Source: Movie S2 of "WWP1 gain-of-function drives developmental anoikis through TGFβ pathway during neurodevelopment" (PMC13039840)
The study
The authors express variants of WWP1, including the hyperactive E798V and the catalytically inactive C890A, in embryonic mouse cortex and in cultured human cells, and examine cell survival, adhesion and migration.

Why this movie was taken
It belongs to time-lapse imaging of human neural progenitor cells (hNPCs, derived from embryonic stem cells, grown on Matrigel), used to follow individual transfected cells. Green is GFP, co-expressed from the transfected plasmid. Blue is most likely the NucView caspase-3 substrate, a dye that becomes fluorescent when cleaved by active caspase-3. Single panel, widefield fluorescence microscope, 37°C, 5% CO2. The printed clock runs from 0 to 24 hours over 25 frames, so probably one frame per hour; how 0 hour relates to transfection is not stated. No scale bar is visible. The available legend does not say which construct is shown: GFP control vector or a WWP1 variant (possibly E798V).

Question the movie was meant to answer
What happens to the attachment, shape and caspase-3 signal of individual GFP-positive cells over time, and how are any changes related in time?

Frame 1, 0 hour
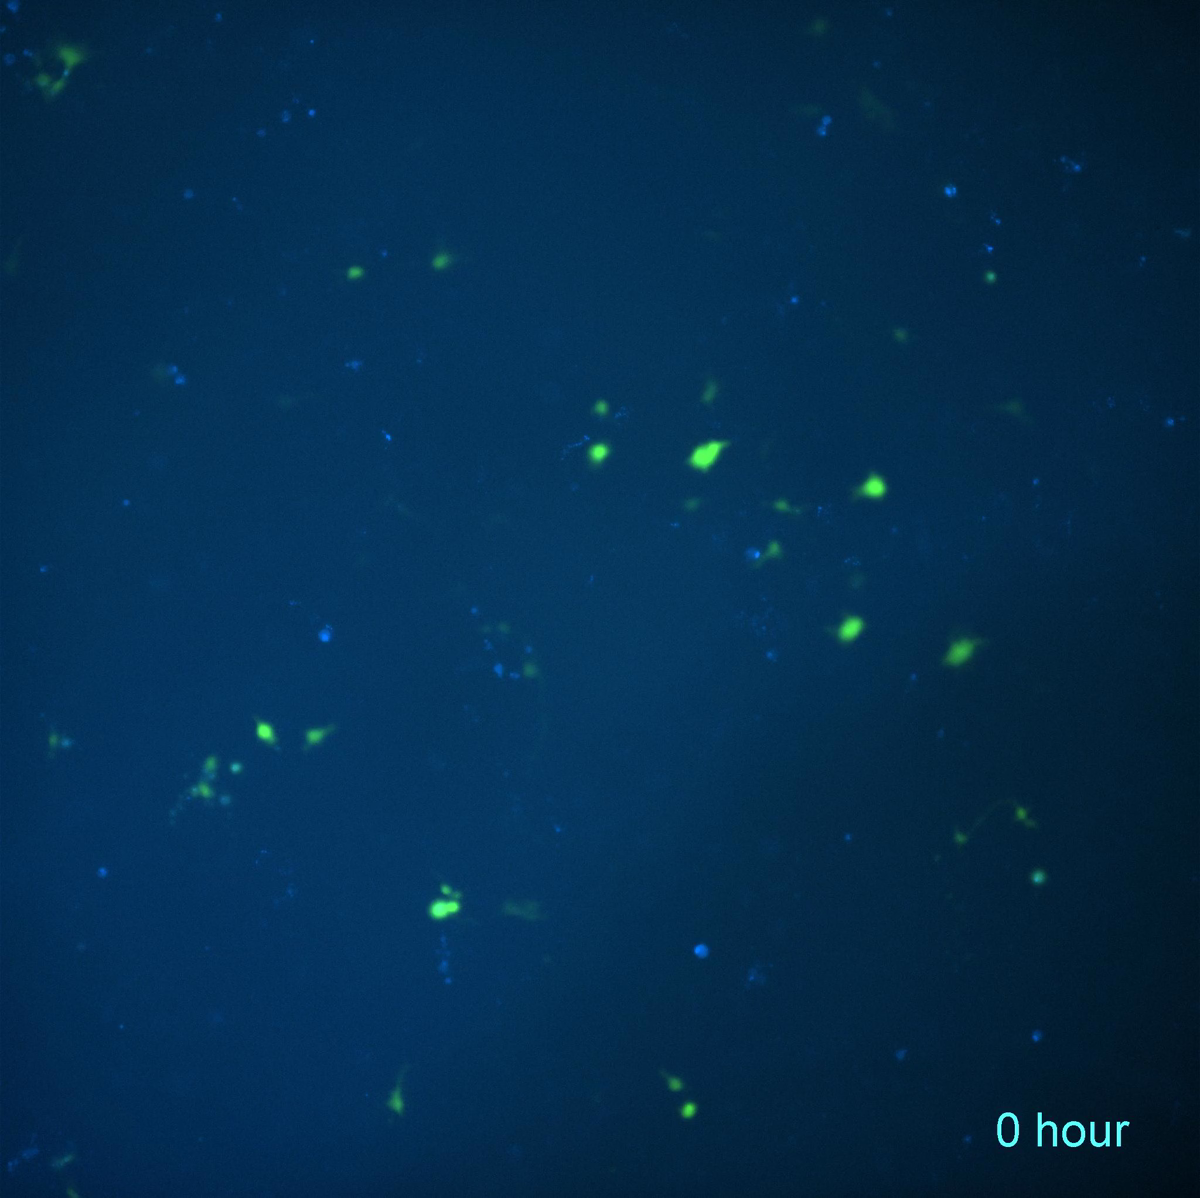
Human neural progenitors normally grip Matrigel through integrins, whose links to actin keep the cells spread and let them extend processes and crawl. Losing that grip can trigger caspase-3 (anoikis), but caspase-3 can also drive rounding and detachment by cutting cytoskeletal and adhesion proteins, so the order of events matters. WWP1 is a HECT-type E3 ligase that tags proteins with ubiquitin, and excess activity could disturb adhesion or survival. Here GFP marks transfected cells, though whether they carry a WWP1 variant or only the control vector is not known. The caspase substrate, probably NucView, releases a DNA-binding dye when cleaved, so it records activation and can persist in dead nuclei.

At the start, the transfected population is sparse and already mixed. Several GFP-bright cells have compact, oval bodies with short tapering processes, suggesting attachment with limited spreading, and most show no obvious caspase signal. A bright doublet with a short beaded tail is the exception: both lobes are already round and the larger one carries weak caspase signal, so its death programme has probably begun. Two fainter GFP-positive bodies appear joined by a long, fine process, and near them a small round cell carries both signals, probably from apoptosis. Many caspase-positive specks lack visible GFP; these are probably untransfected dying cells, apoptotic fragments or cells that have lost GFP. Death therefore predates the recording, and its cause cannot be assigned yet. The intact, caspase-negative cells are the ones to follow.

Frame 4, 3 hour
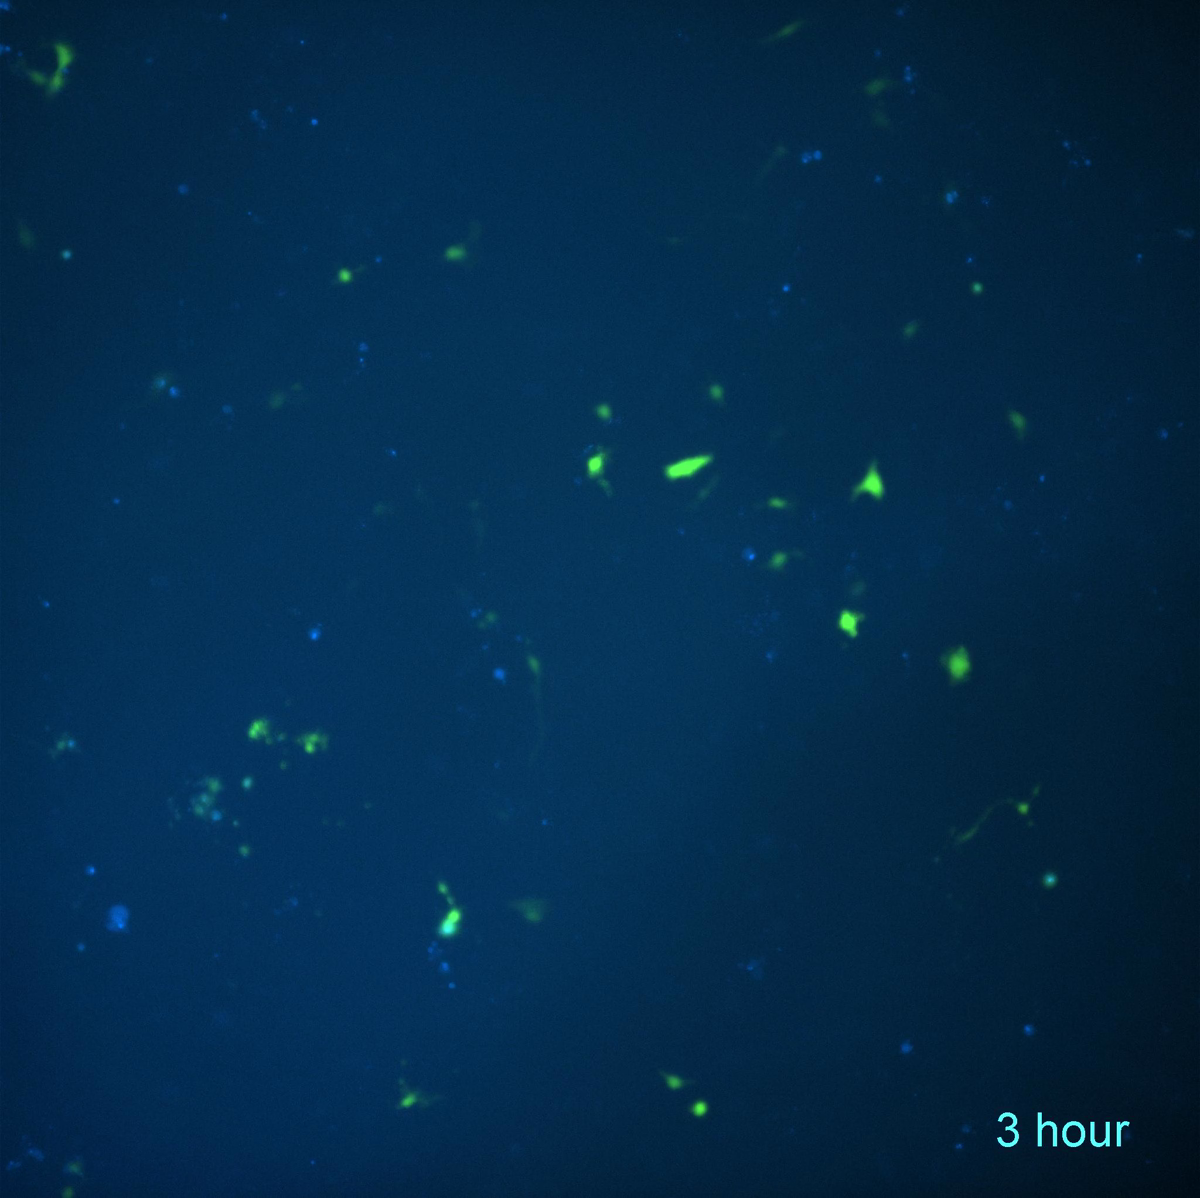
The transfected progenitors are taking separate paths: some remodel their attachment while others die. Two neighbouring cells that had tapered processes and no obvious caspase signal change in sequence. One turns irregular and sheds small pieces by 2 hours while the other draws in its process and becomes compact. By 3 hours both have broken into clusters of GFP-filled blebs, still in place and without clear caspase signal. Forceful apoptotic blebbing depends on caspase cleavage of ROCK1 in other cells (PMC8087448), so activity may be below detection or the reporter may lag; caspase-independent death also remains possible.

The bright doublet was already rounded with weak caspase signal in its larger lobe at the start. That signal roughly doubles by 2 hours as the lobe swings around its partner, so it is tethered rather than spread. The partner's signal is much weaker, so activation is strongest in one cell or apoptotic lobe; which came first, rounding or activation, cannot be seen.

Elsewhere, bright caspase-negative cells elongate or become angular, and a faint one keeps a long process, which argues for working adhesion. Large caspase-positive bodies without GFP that appear in only one frame are probably detached dead cells drifting past.

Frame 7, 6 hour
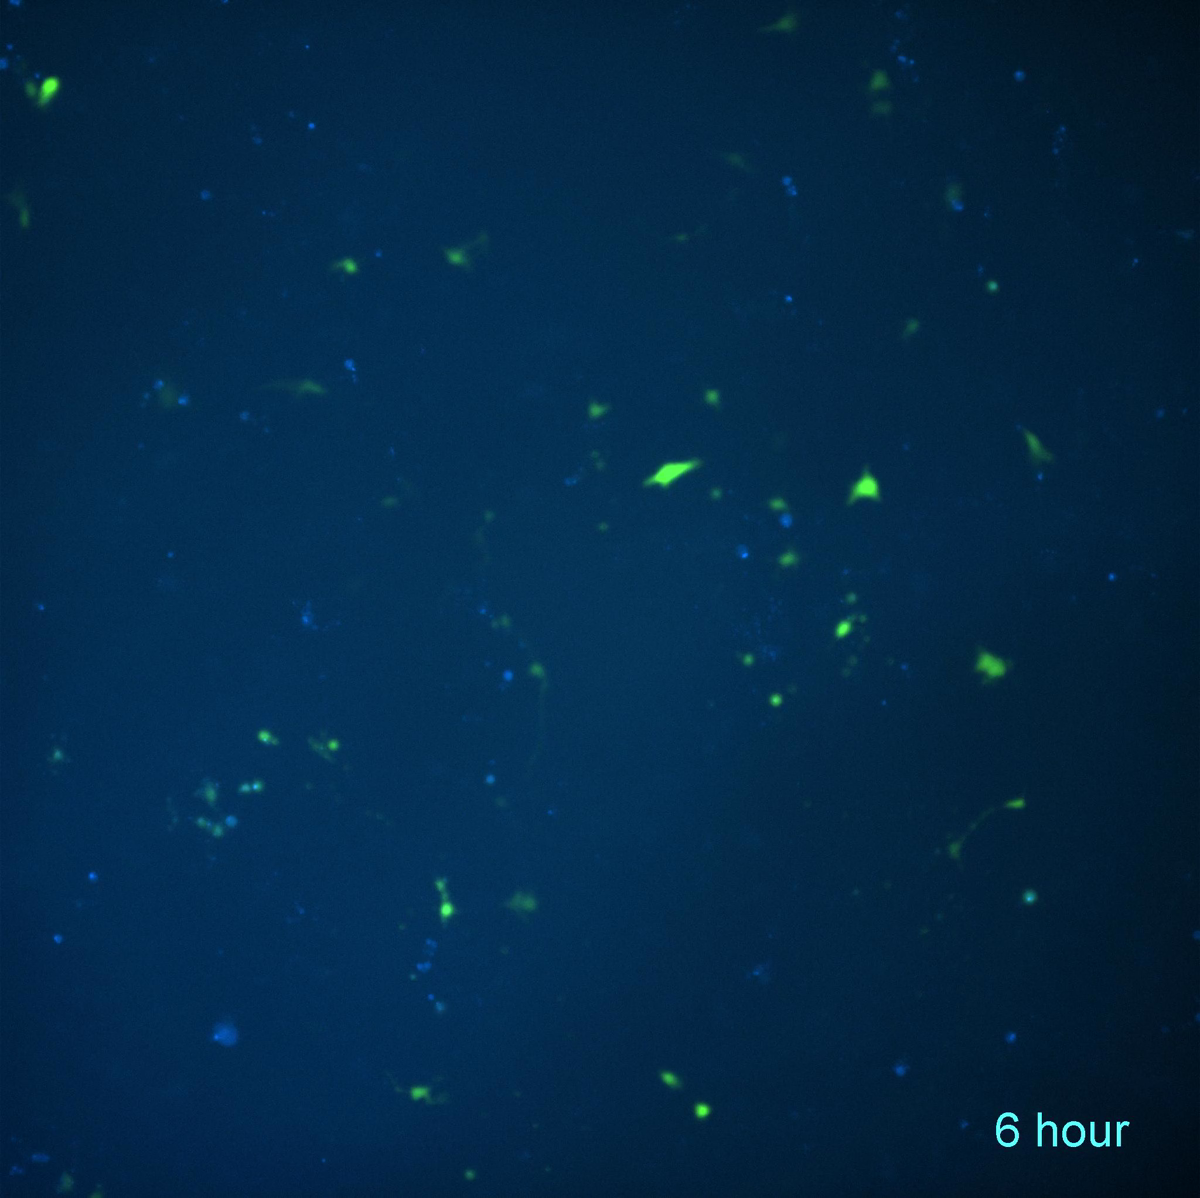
Two more transfected progenitors disassemble in this interval, mostly with a silent reporter. One bright cell becomes lobed at 4 hours and leaves only faint remnants by 6 hours. Another, compact and angular at 3 hours, sheds GFP-filled pieces from 4 hours, then shrinks to a small oval body among debris; one of its pieces shows weak caspase signal by 5 to 6 hours. A round piece beside the first neighbour to bleb is clearly caspase-positive at 4 hours, an hour after that cell broke up, while the other neighbour's remains stay negative. Apoptotic actomyosin contraction could split cells this way, with the reporter catching up only where a piece holds DNA. Other small round GFP bodies are probably drifting fragments.

In the doublet, the strongly caspase-positive lobe separates by 4 hours and is gone by 5, probably by detaching or breaking up. Its rounded partner stays in place but now carries weak caspase signal of its own, so both lobes appear to be dying, at different speeds.

Other progenitors still grip and remodel: the broad cell shifts while staying spread, the elongated one shortens then re-extends pointed ends, and fainter cells lengthen. One branched cell instead becomes compact without caspase signal, so its fate remains open.

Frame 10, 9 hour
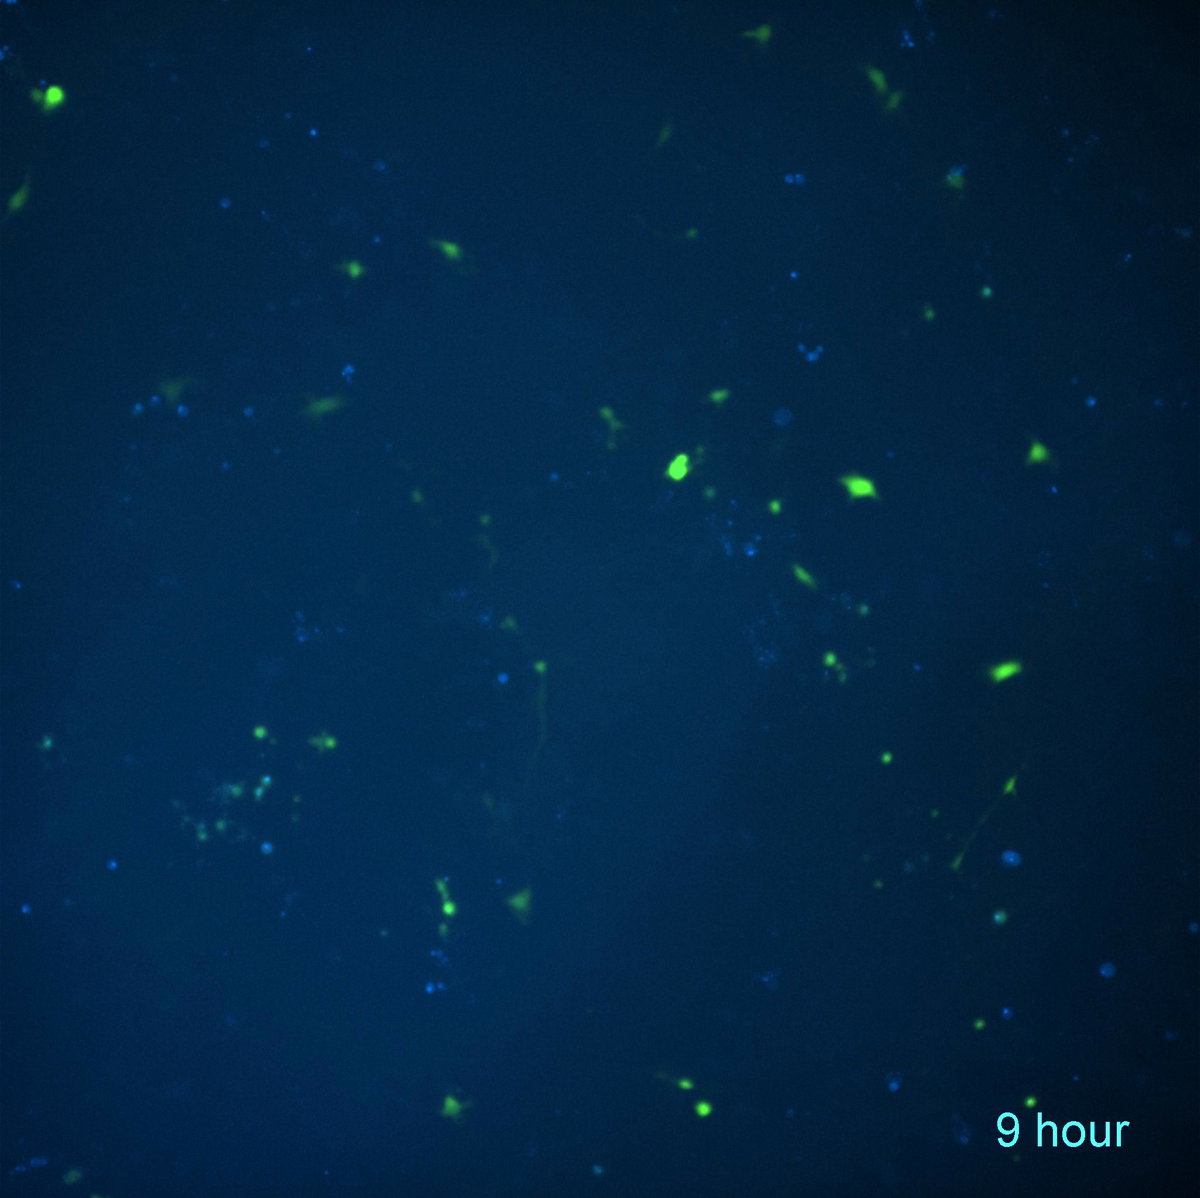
Several attached progenitors are pulling in their edges, while others keep gripping and crawling. The bright elongated cell shortens at 7 hours, becomes teardrop-shaped at 8 and is a compact, two-lobed body at 9, with at most a trace of caspase signal at the limit of detection. Early blebbing would fit, given how earlier cells broke up, but division or reversible contraction could look similar. The broad cell also narrows into a short rod and brightens, probably because its cytoplasm is thickening. A fainter neighbour stretches at 8 hours, then rounds up within an hour, and is caspase-negative.

Adhesion persists elsewhere: the bright angular cell re-forms its corners, a faint cell becomes spindle-shaped as it moves, and the long fine process straightens between its two bodies, probably under tension.

The cell that shed pieces earlier divides further into round bodies, and one of its shed pieces keeps a weak but rising caspase signal. The main remnant of the first neighbour to bleb is also weakly positive by 7 to 8 hours. Some of these deaths therefore do involve caspase, detected hours after breakup. The double-positive round cell near the long process persists but shifts, so it is probably only loosely held.

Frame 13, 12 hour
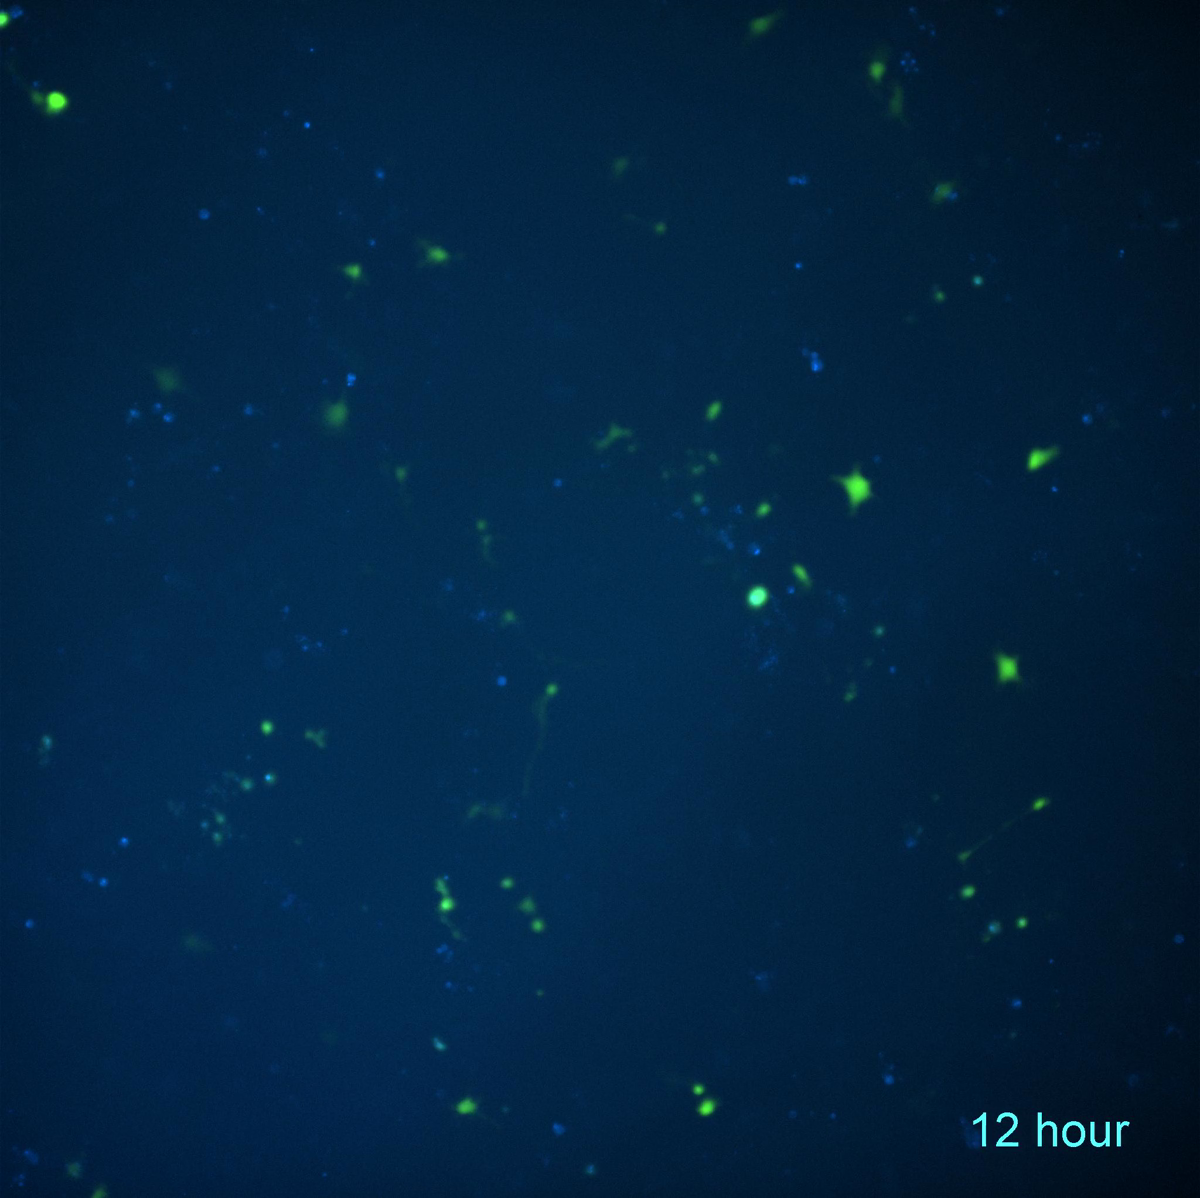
The bright progenitor that shortened and became two-lobed now gives the clearest order of events. It holds its place at 10 hours with at most a faint caspase signal, barely above that of other compact bright cells. By 11 hours that site holds only faint GFP fragments, and an equally bright round body, almost certainly the same cell, lies about four cell widths away with the reporter clearly rising. By 12 hours it has moved again and is strongly double-positive. Retraction and rounding from 7 to 9 hours therefore preceded clear caspase signal, which emerged around detachment. This fits anoikis, but a faint signal while still in place, together with reporter lag, leaves room for caspase-3 to have acted first. Breakup at the old site makes division unlikely.

The broad cell shows that contraction can be reversible: compact at 10 hours, it has re-spread into a four-cornered shape by 12. The bright angular cell also extends several pointed processes, so adhesion still works in both.

Another, fainter spread cell pulls into a crescent at 10 hours. Round GFP bodies brighter than the cell lie beside it at 11 to 12 hours while its own body persists, so they may be drifting pieces from elsewhere rather than its own breakup.

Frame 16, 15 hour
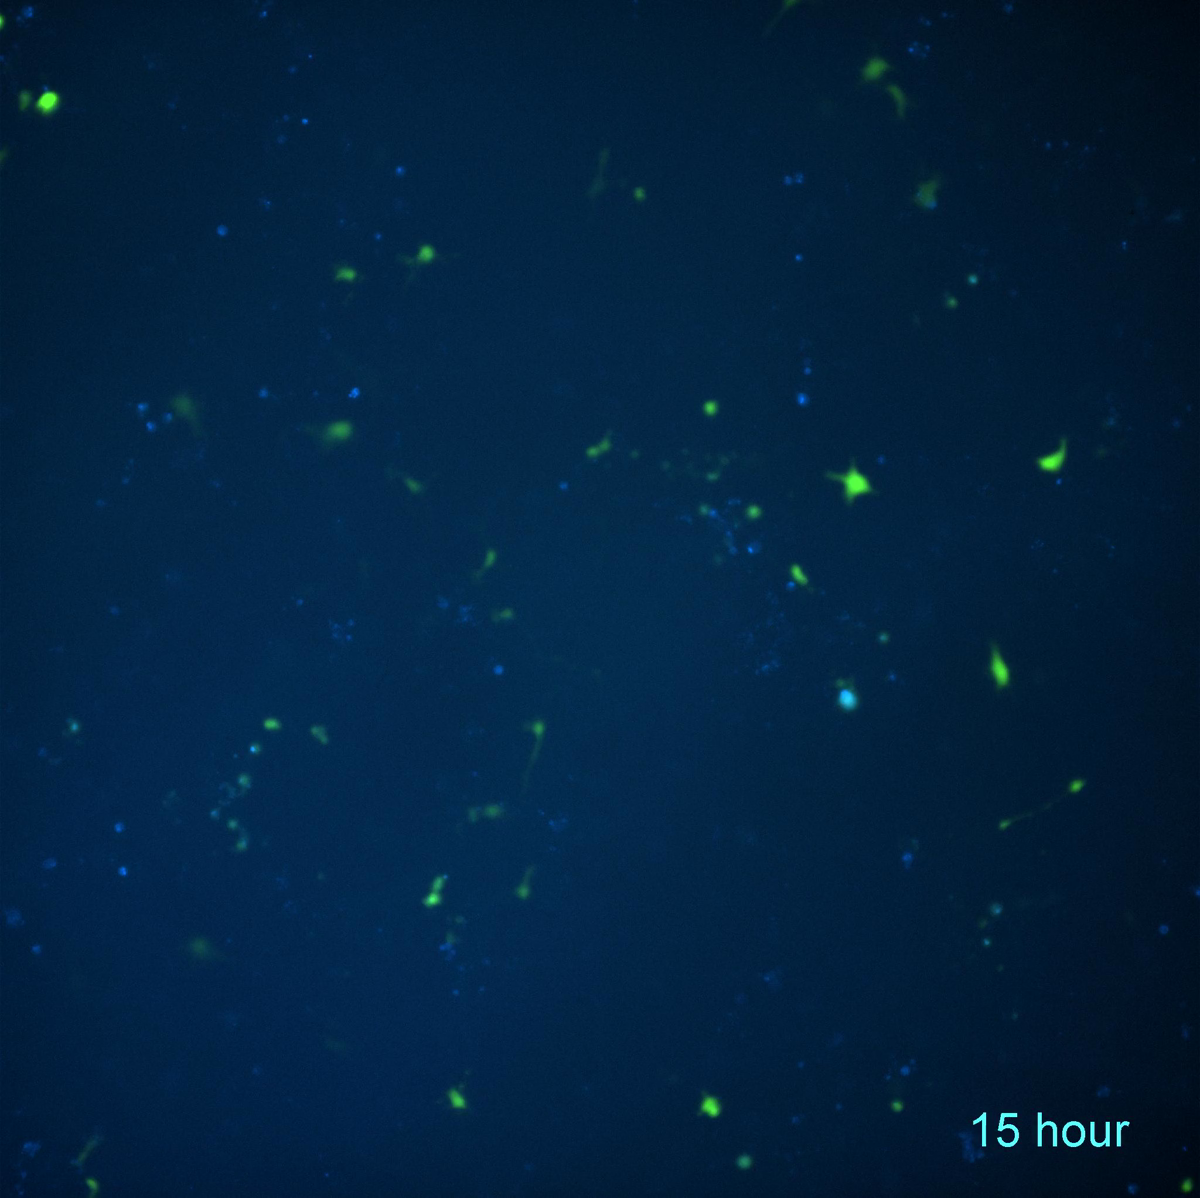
The detached double-positive progenitor is moving into late death: its caspase signal roughly doubles from 12 to 15 hours while GFP falls by more than half, until the caspase signal dominates. Cleaved dye bound to DNA would stay in the nucleus while GFP, a soluble protein, leaks through a failing membrane, so secondary necrosis is probable, though GFP degradation could contribute. It stays near its site until 14 hours, then lies about seven cell widths away at 15, consistent with a cell that no longer grips Matrigel.

Still-attached cells remain caspase-negative and active. The broad cell converts from four corners to a tapered body by 13 hours and a long-tailed one by 14, probably polarising to crawl. Its angular neighbour keeps its pointed processes, and another bright cell elongates, then bends. The faint cell that had round bodies beside it is alone at 13 hours and puts out a new process by 14 to 15, so its contraction was reversible too. The bodies joined by the fine process shift together with the process intact, suggesting coordinated migration or one bipolar cell rather than two.

Two small oval GFP bodies beside the debris round up by 15 hours without caspase signal; rounding alone still does not predict activation.

